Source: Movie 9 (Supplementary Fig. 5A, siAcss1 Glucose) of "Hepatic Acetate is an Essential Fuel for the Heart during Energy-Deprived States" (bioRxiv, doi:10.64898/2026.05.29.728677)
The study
The authors ask which circulating metabolites the mouse heart can use as fuel when nutrients are scarce, and test the role of Acss1, a mitochondrial enzyme that converts acetate to acetyl-CoA. They use perfused hearts, living mice and cultured primary cardiomyocytes.

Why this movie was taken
It belongs to a set recording spontaneous beating of cultured cardiomyocytes after Acss1 knockdown under different nutrient conditions. The cells were isolated from newborn (day 1-3) mouse hearts, enriched by pre-plating to remove fibroblasts, and treated with siRNA against Acss1. The file name indicates the glucose condition, presumably glucose-containing medium without energy restriction; the movie has no caption, so this is not certain. Single panel, transmitted light on an inverted microscope, no fluorescent marker described. The printed clock runs from 00:00:00 to 00:00:15, read here as about 15 s (126 frames). Scale bar 20 µm according to the figure legend.

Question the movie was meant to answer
Do Acss1-knockdown cardiomyocytes in this condition show spontaneous beating, and if so where, how often and how regularly?

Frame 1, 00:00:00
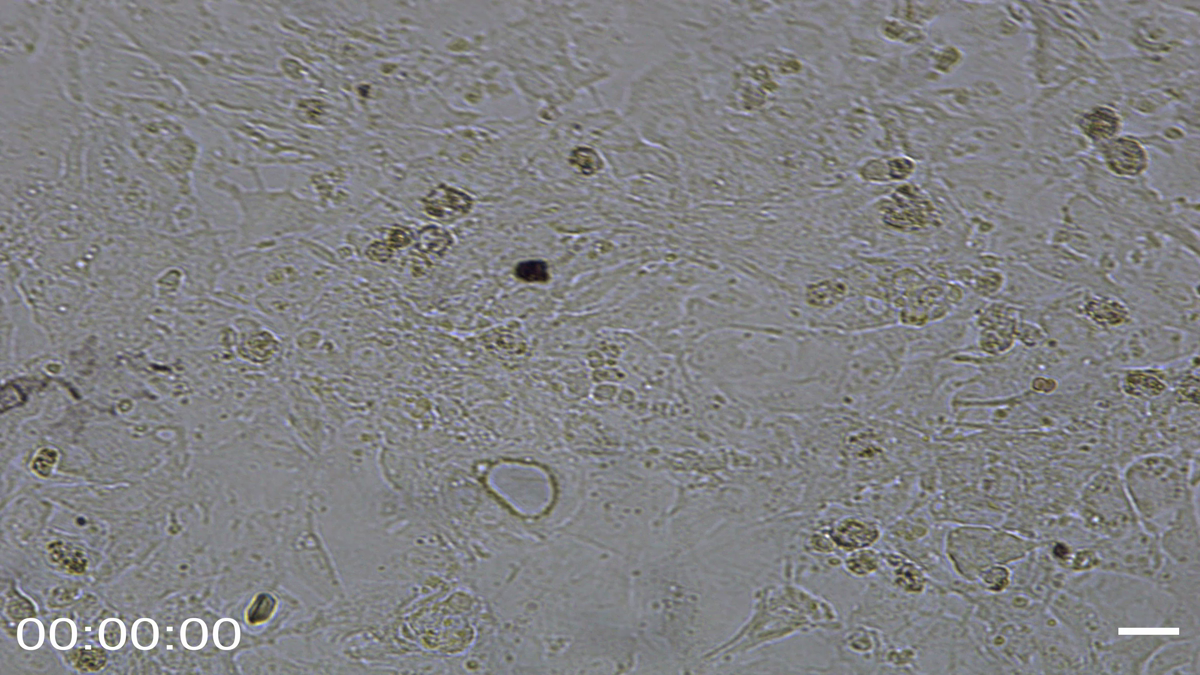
Neonatal mouse cardiomyocytes form a nearly continuous, flattened layer here, with spread cells overlapping at their edges and a few thin or open areas between them. In such cultures generally, immature cardiomyocytes can fire spontaneously: pacemaker currents and calcium leaking from the sarcoplasmic reticulum depolarise the membrane, L-type channels admit calcium, ryanodine receptors release more, and myosin pulls on actin until SERCA and the sodium-calcium exchanger clear the calcium. Gap junctions can spread each beat to neighbours. Myosin, SERCA and the sodium pump all consume ATP, so beating depends on fuel supply.

Acss1 lets mitochondria turn acetate into acetyl-CoA for the TCA cycle. Glucose reaches the same pool through glycolysis and pyruvate dehydrogenase, so if glucose is indeed present, Acss1-depleted cells should have a route around the block. The movie tests whether they still beat, and how regularly.

Most cells are attached and spread, so the layer looks structurally intact. Scattered rounded, granular cells, singly or in clusters, are probably dying or poorly attached, a common result of isolation and transfection. Without a marker, cardiomyocytes cannot be told from residual fibroblasts, nor knockdown confirmed. One still cannot separate a resting cell from a contracting one; beating must show as repeated, reversible displacement.

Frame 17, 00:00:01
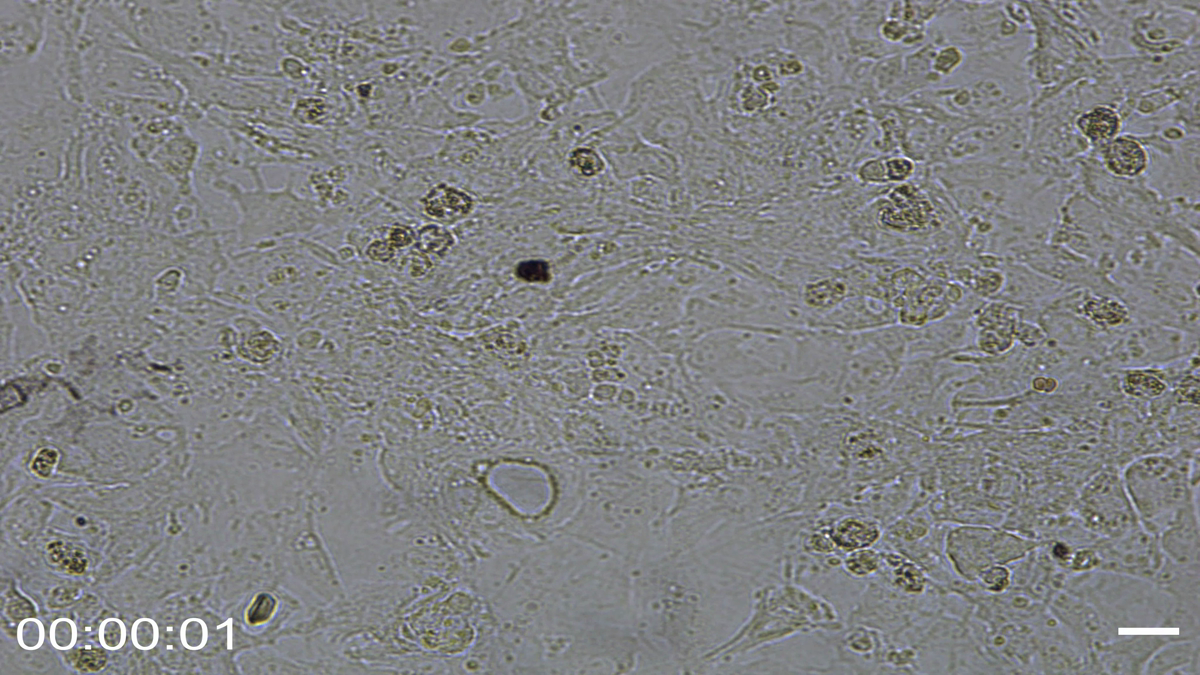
The layer rests for more than a second and then beats twice, at about 1.3 and 1.8 s. In each beat the small rounded cells are carried about 1.5 µm toward the dark particle, while cells beyond the particle are pulled back the other way. The upper layer and the separate sheet beyond the open gap shift within the same frame, so close to half of the field moves at once. Bare zones stay put and different areas move in different directions, so this is tissue shortening, not stage drift. The first beat comes and goes within about a quarter of a second; at 1.9 s the second is half released.

This speed fits calcium release triggering myosin, followed by clearance through SERCA and the sodium-calcium exchanger. Near-simultaneous movement suggests that gap junctions carry one depolarisation through most of the cells, although no coupling is seen directly. Before these beats, a granular cell group near the culture's thin area twitches by itself at about 0.2 and 0.9 s, so some cells also fire locally. The smear over part of the field in the first frame lacks this converging pattern and is probably a camera jolt rather than a beat.

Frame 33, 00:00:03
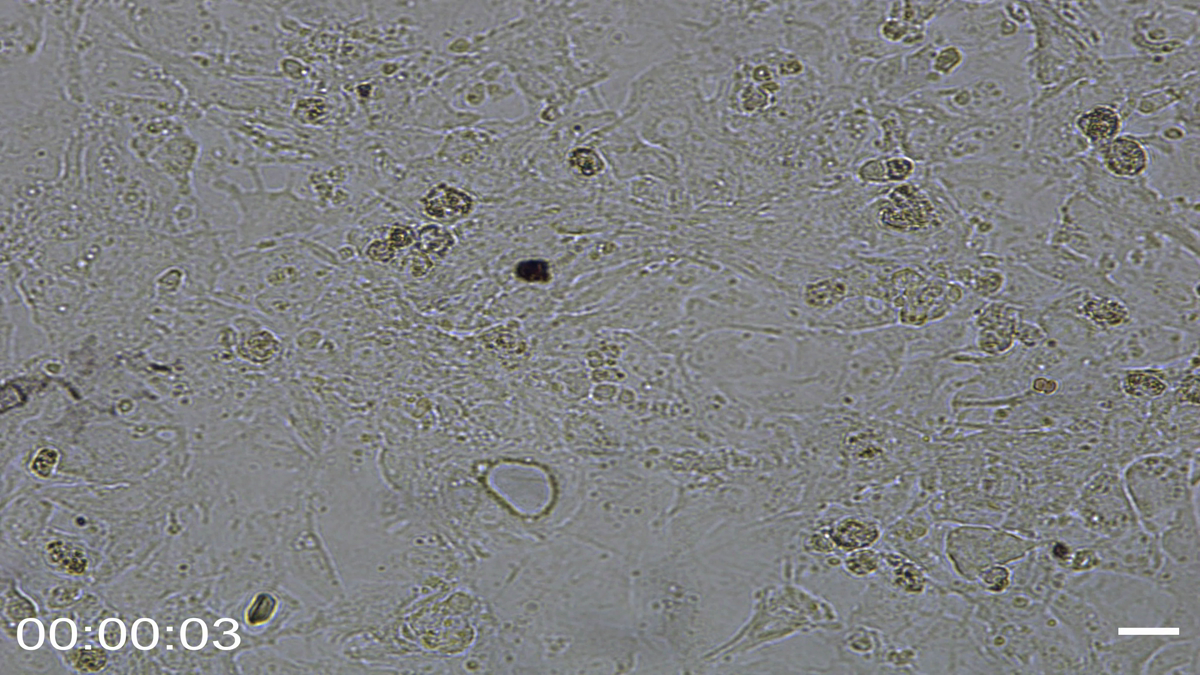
The layer keeps beating, three times in this interval, at about 2.4, 3.0 and 3.8 s. Each time the small rounded cells and the spread cells beneath them are drawn toward the dark particle, the tissue beyond it is pulled the opposite way, and the sheet on the far side of the open gap shortens with them. The beat at 3.8 s is among the strongest so far, with the central patch displaced by nearly 2 µm, and the cells are most of the way back as the interval ends.

The gaps are about 0.55 s before each of the first two beats and 0.85 s before the third, so the cells fire more than once a second but not evenly. The cells return to the same resting positions between beats, which suggests that calcium is cleared and myosin detaches each time, with no residual shortening. That repeated release needs ATP for SERCA and for myosin detachment. The beat near 3.0 s looks weaker, but its peak may simply have fallen between two frames.

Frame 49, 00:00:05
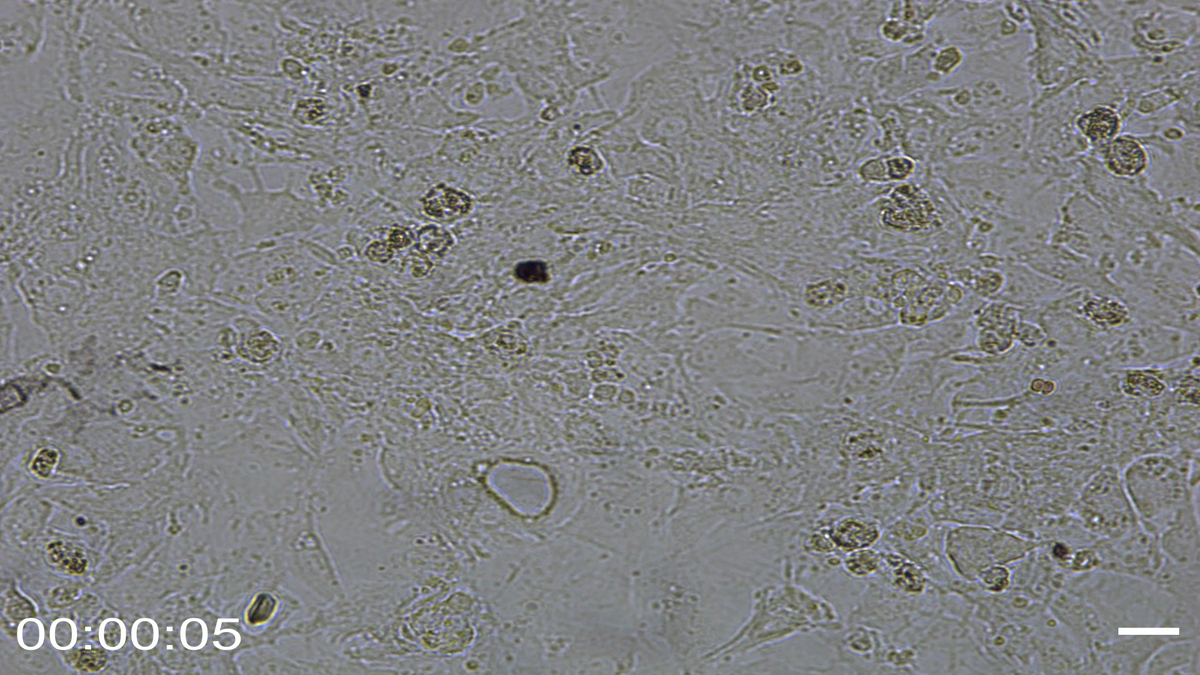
The layer beats twice more, at about 4.4 and 5.4 s, and is relaxed again as this interval closes. Both are strong, coordinated contractions: the patch between the small rounded cells and the dark particle shortens, its two sides converge, and the sheet beyond the open gap pulls at the same moment. The movement lasts only a frame or two, about 0.1 to 0.3 s, so a still taken between beats shows resting cells.

The pause before the second beat is about 1.0 s, nearly twice the shortest gaps so far. The beat after it moves the patch about 1.9 µm, compared with 1.4 µm for the one before. Longer rest can let the sarcoplasmic reticulum refill and release channels recover, which would strengthen the next beat, but two beats sampled this coarsely cannot show that. The irregular spacing could come from shifting or competing pacemaker sites: in other neonatal and fetal mouse ventricular cultures the site of origin switches often (PMC9541716). Calling it an effect of Acss1 loss would need control-siRNA cells in the same medium.

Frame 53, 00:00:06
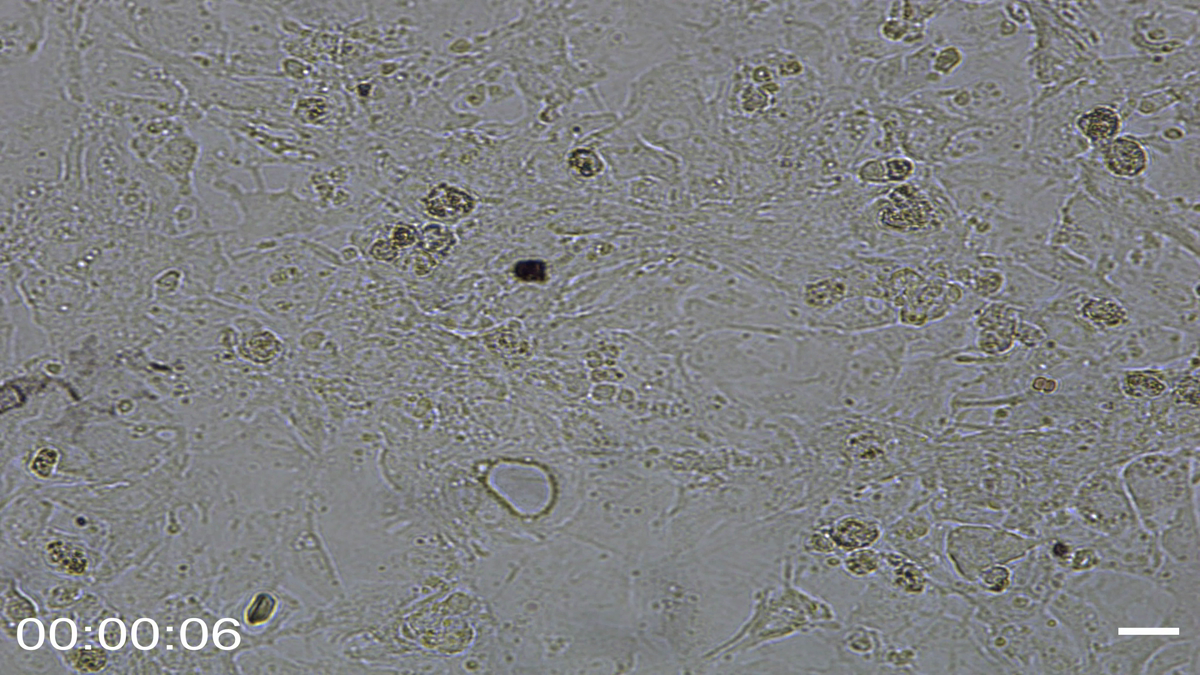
Most of the layer contracts again, about 0.9 s after the previous beat. The small rounded cells are carried some 1.6 µm toward the dark particle and pressed closer to their larger neighbour, while cells beyond the particle move back toward the patch by about 1 µm. The sheet on the far side of the open gap shortens at the same time, so about half of the field is displaced. The gap's own rim moves only about 0.3 µm and the bare areas stay still, which rules out stage drift. The rounded cells are probably passive riders on spread cardiomyocytes shortening beneath them.

The layer goes from rest to near-full shortening within one frame, about 0.12 s, and is still shortened in the next. That fits calcium-triggered myosin pulling and is far too fast for crawling. Movement is strongest in the patch beside the rounded cells, perhaps because contractile cells are densest or best attached there. Shortly before, the granular cell group near the thin area twitched without the rest of the layer, so its firing is only partly tied to the common rhythm.

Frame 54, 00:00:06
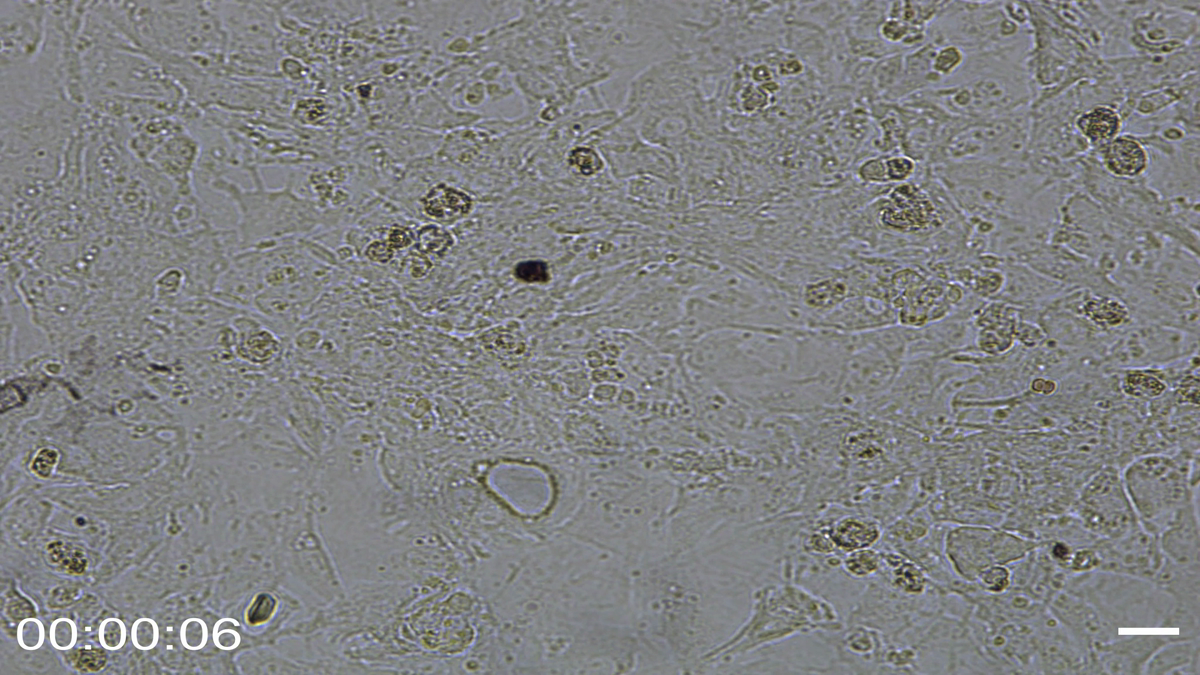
The layer relaxes completely within a single frame, about 0.12 s. The small rounded cells spring back from their larger neighbour, the cells beyond the dark particle return the other way, and the sheet across the open gap recoils with them. The whole beat, from rest to shortened and back, therefore took roughly a quarter to a third of a second. Opposite recoil on the two sides of the patch, and in two separate parts of the layer, fits release of contracting tissue rather than drift.

Underneath, calcium is probably being pumped back into the sarcoplasmic reticulum by SERCA and expelled by the sodium-calcium exchanger, letting myosin detach while stretched cytoskeleton and attachments pull the cells back to length. SERCA and myosin detachment both need ATP, and release this fast and complete, repeated beat after beat, suggests the supply is adequate. That fits glucose supplying fuel despite Acss1 knockdown, but does not prove it, because other fuels and incomplete knockdown remain possible.

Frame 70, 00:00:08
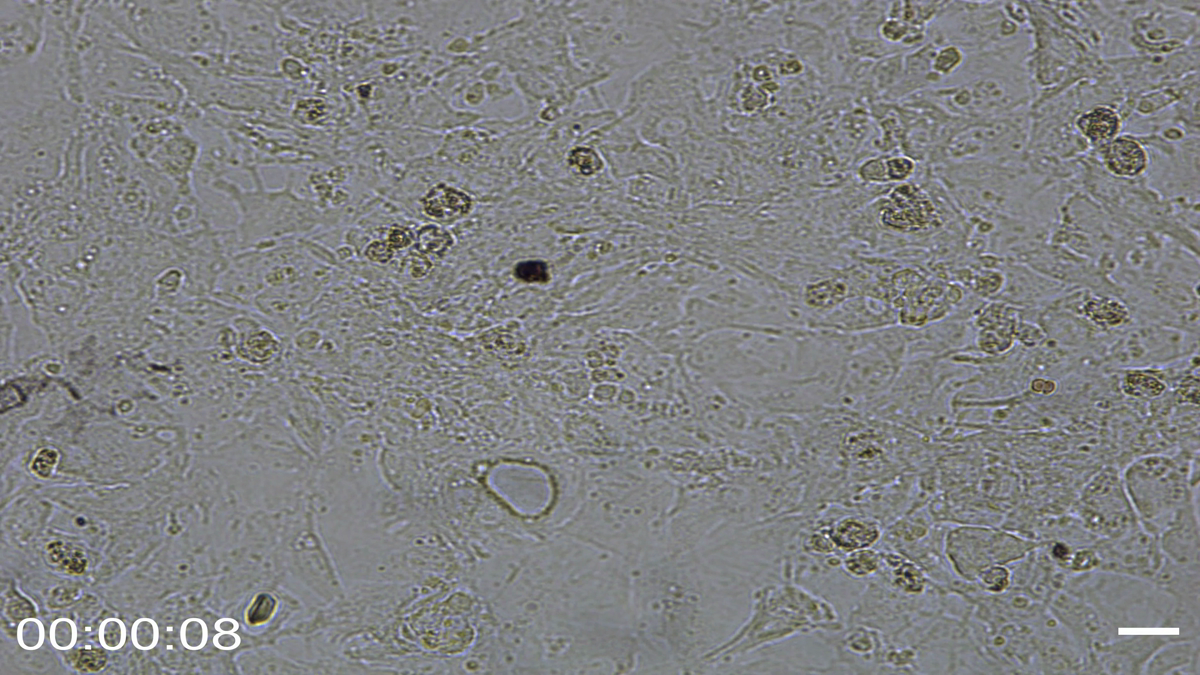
The layer beats three more times here, at about 6.9, 7.4 and 8.3 s, and has just relaxed as the interval ends. The first beat is strong and follows the previous one by 0.6 s, again with the patch beside the rounded cells, the upper layer and the sheet beyond the open gap shortening together. The second comes about 0.55 s later and is the weakest so far, moving the central patch about 0.8 µm instead of 1.5 to 1.9 µm. After a longer pause of about 0.8 s, the third is strong again.

A weak beat soon after a strong one fits incomplete recovery: ryanodine receptors and L-type channels may still be partly refractory, or the calcium store not yet refilled, so less myosin is activated. Fewer cells taking part, or a peak missed between frames, could look the same. Between beats the cells return to the same resting positions, with no residual shortening. In the last beat the cells nearer the open gap appear to move one frame earlier than the rest, but a camera that reads line by line could produce that, so the starting site remains unknown.

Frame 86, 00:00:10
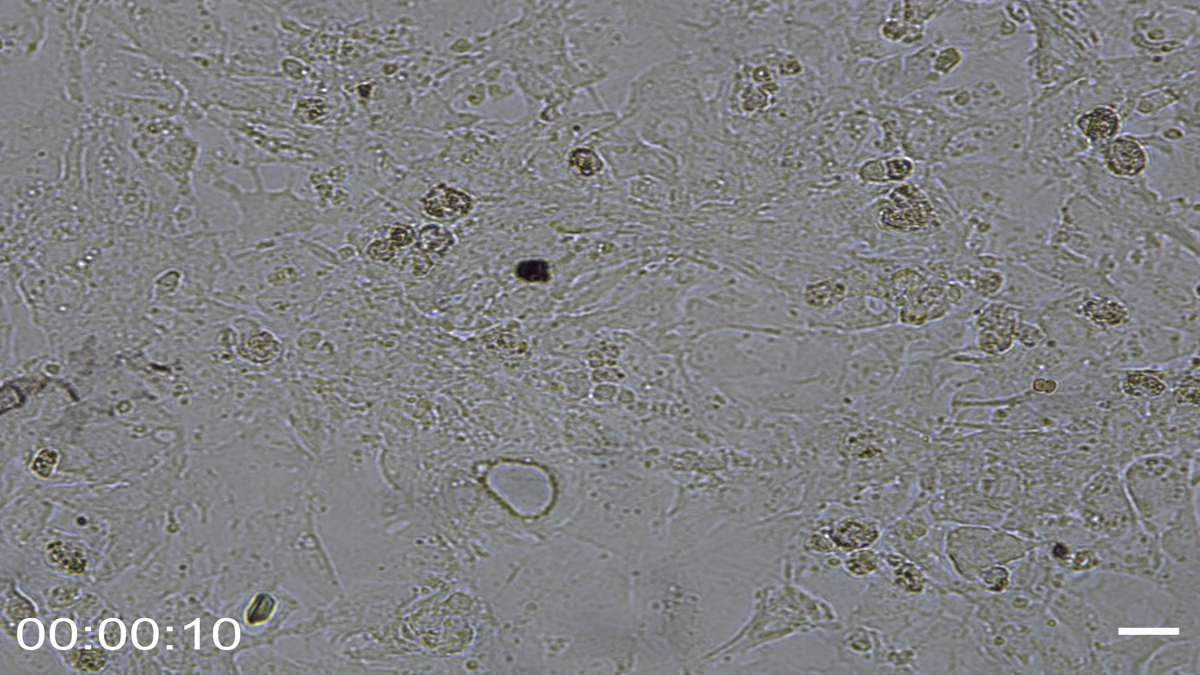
The layer beats three times in this interval, at about 8.8, 9.7 and 10.3 s. Each beat draws the small rounded cells toward the dark particle and shortens the sheet across the open gap at nearly the same time, and the first two displace the central patch by about 1.7 to 1.9 µm. The third is smaller, about 1 µm, and is still partly held as the interval ends, though its true peak may lie between frames.

The gaps are roughly 0.5, 0.9 and 0.6 s, so short and long intervals mix without a fixed rhythm. The common movement suggests that the cells answer one trigger, while the uneven timing suggests that the trigger itself is unsteady, perhaps because several immature cells compete to pace the layer. The full-sized contraction only half a second after the previous beat shows that a short gap does not always weaken the next one. Calcium release and pacemaker currents are not visible here, so the source of the variation stays open.

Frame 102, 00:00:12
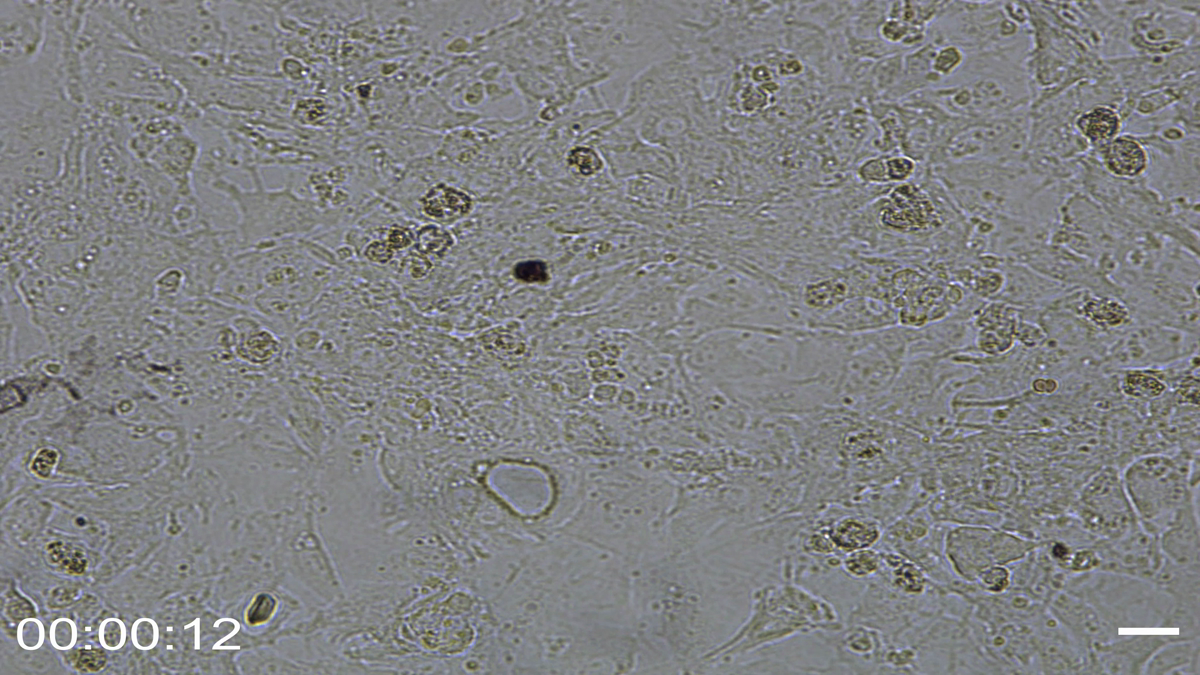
The layer finishes relaxing from the last beat and contracts twice more, at about 11.1 and 11.6 s, resting in between and afterwards. Both contractions again involve the patch beside the rounded cells, the upper layer and the sheet beyond the open gap, but they move the patch only about 0.9 to 1.2 µm, less than most earlier beats. The second is spread over two frames, so some of its apparent weakness may come from sampling.

The gaps are about 0.8 and 0.5 s. The first beat is fairly weak despite a long rest, so recovery time alone does not set the strength. The number of cells recruited, the calcium released per beat, or the site that starts the beat could also vary. Each time the cells return fully, so calcium clearance and myosin detachment still keep up. The weaker beats do not show an energy shortage, which would need a sustained decline or a comparison with control-siRNA cells.

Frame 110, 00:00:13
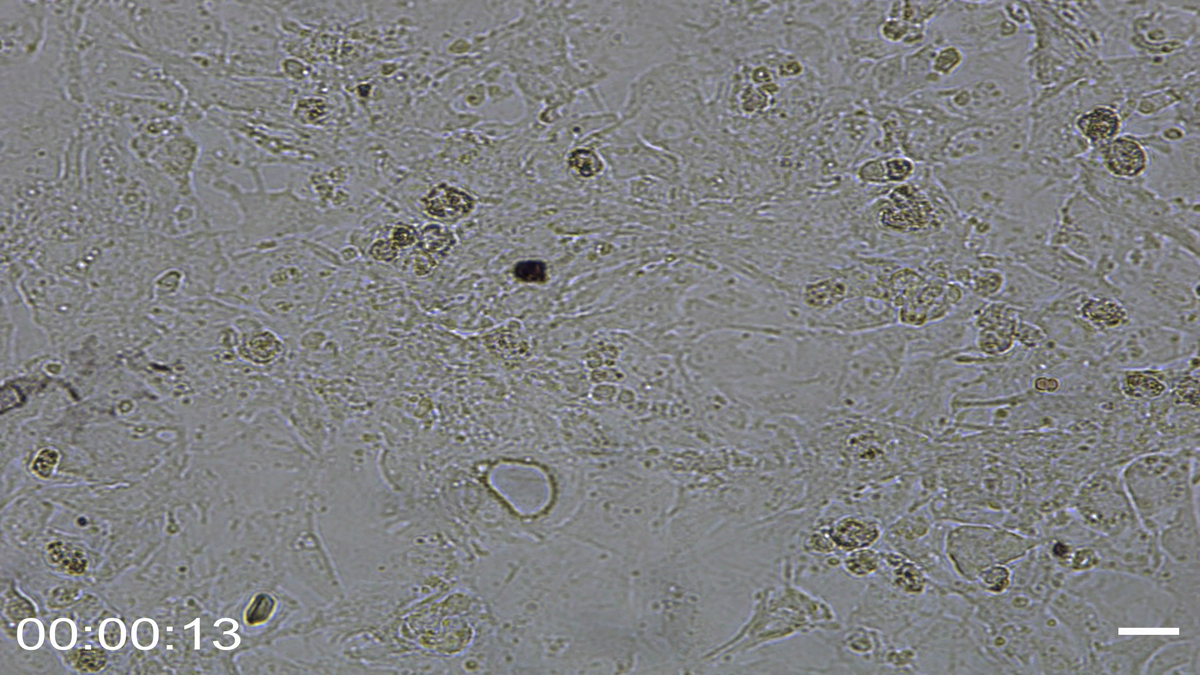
The layer beats strongly at about 12.6 s and starts another full contraction as the clock reaches 13 s. In both, the small rounded cells are carried about 1.5 µm toward the dark particle, the cells beyond the particle are pulled back about 1 µm, and the sheet across the open gap shortens with them, so more than half of the field is displaced. The dark particle itself moves less, about 0.4 µm, probably because it sits between two sides that pull in opposite directions.

The first of these followed a rest of about 0.9 s and the second a rest of about 0.7 s. The patch now moves 1.7 to 1.9 µm, so the smaller beats just before were not a lasting decline. That argues against progressive ATP loss over these seconds and fits beat-to-beat variation in calcium release or recruitment. The second beat is seen only in its contracting phase here.

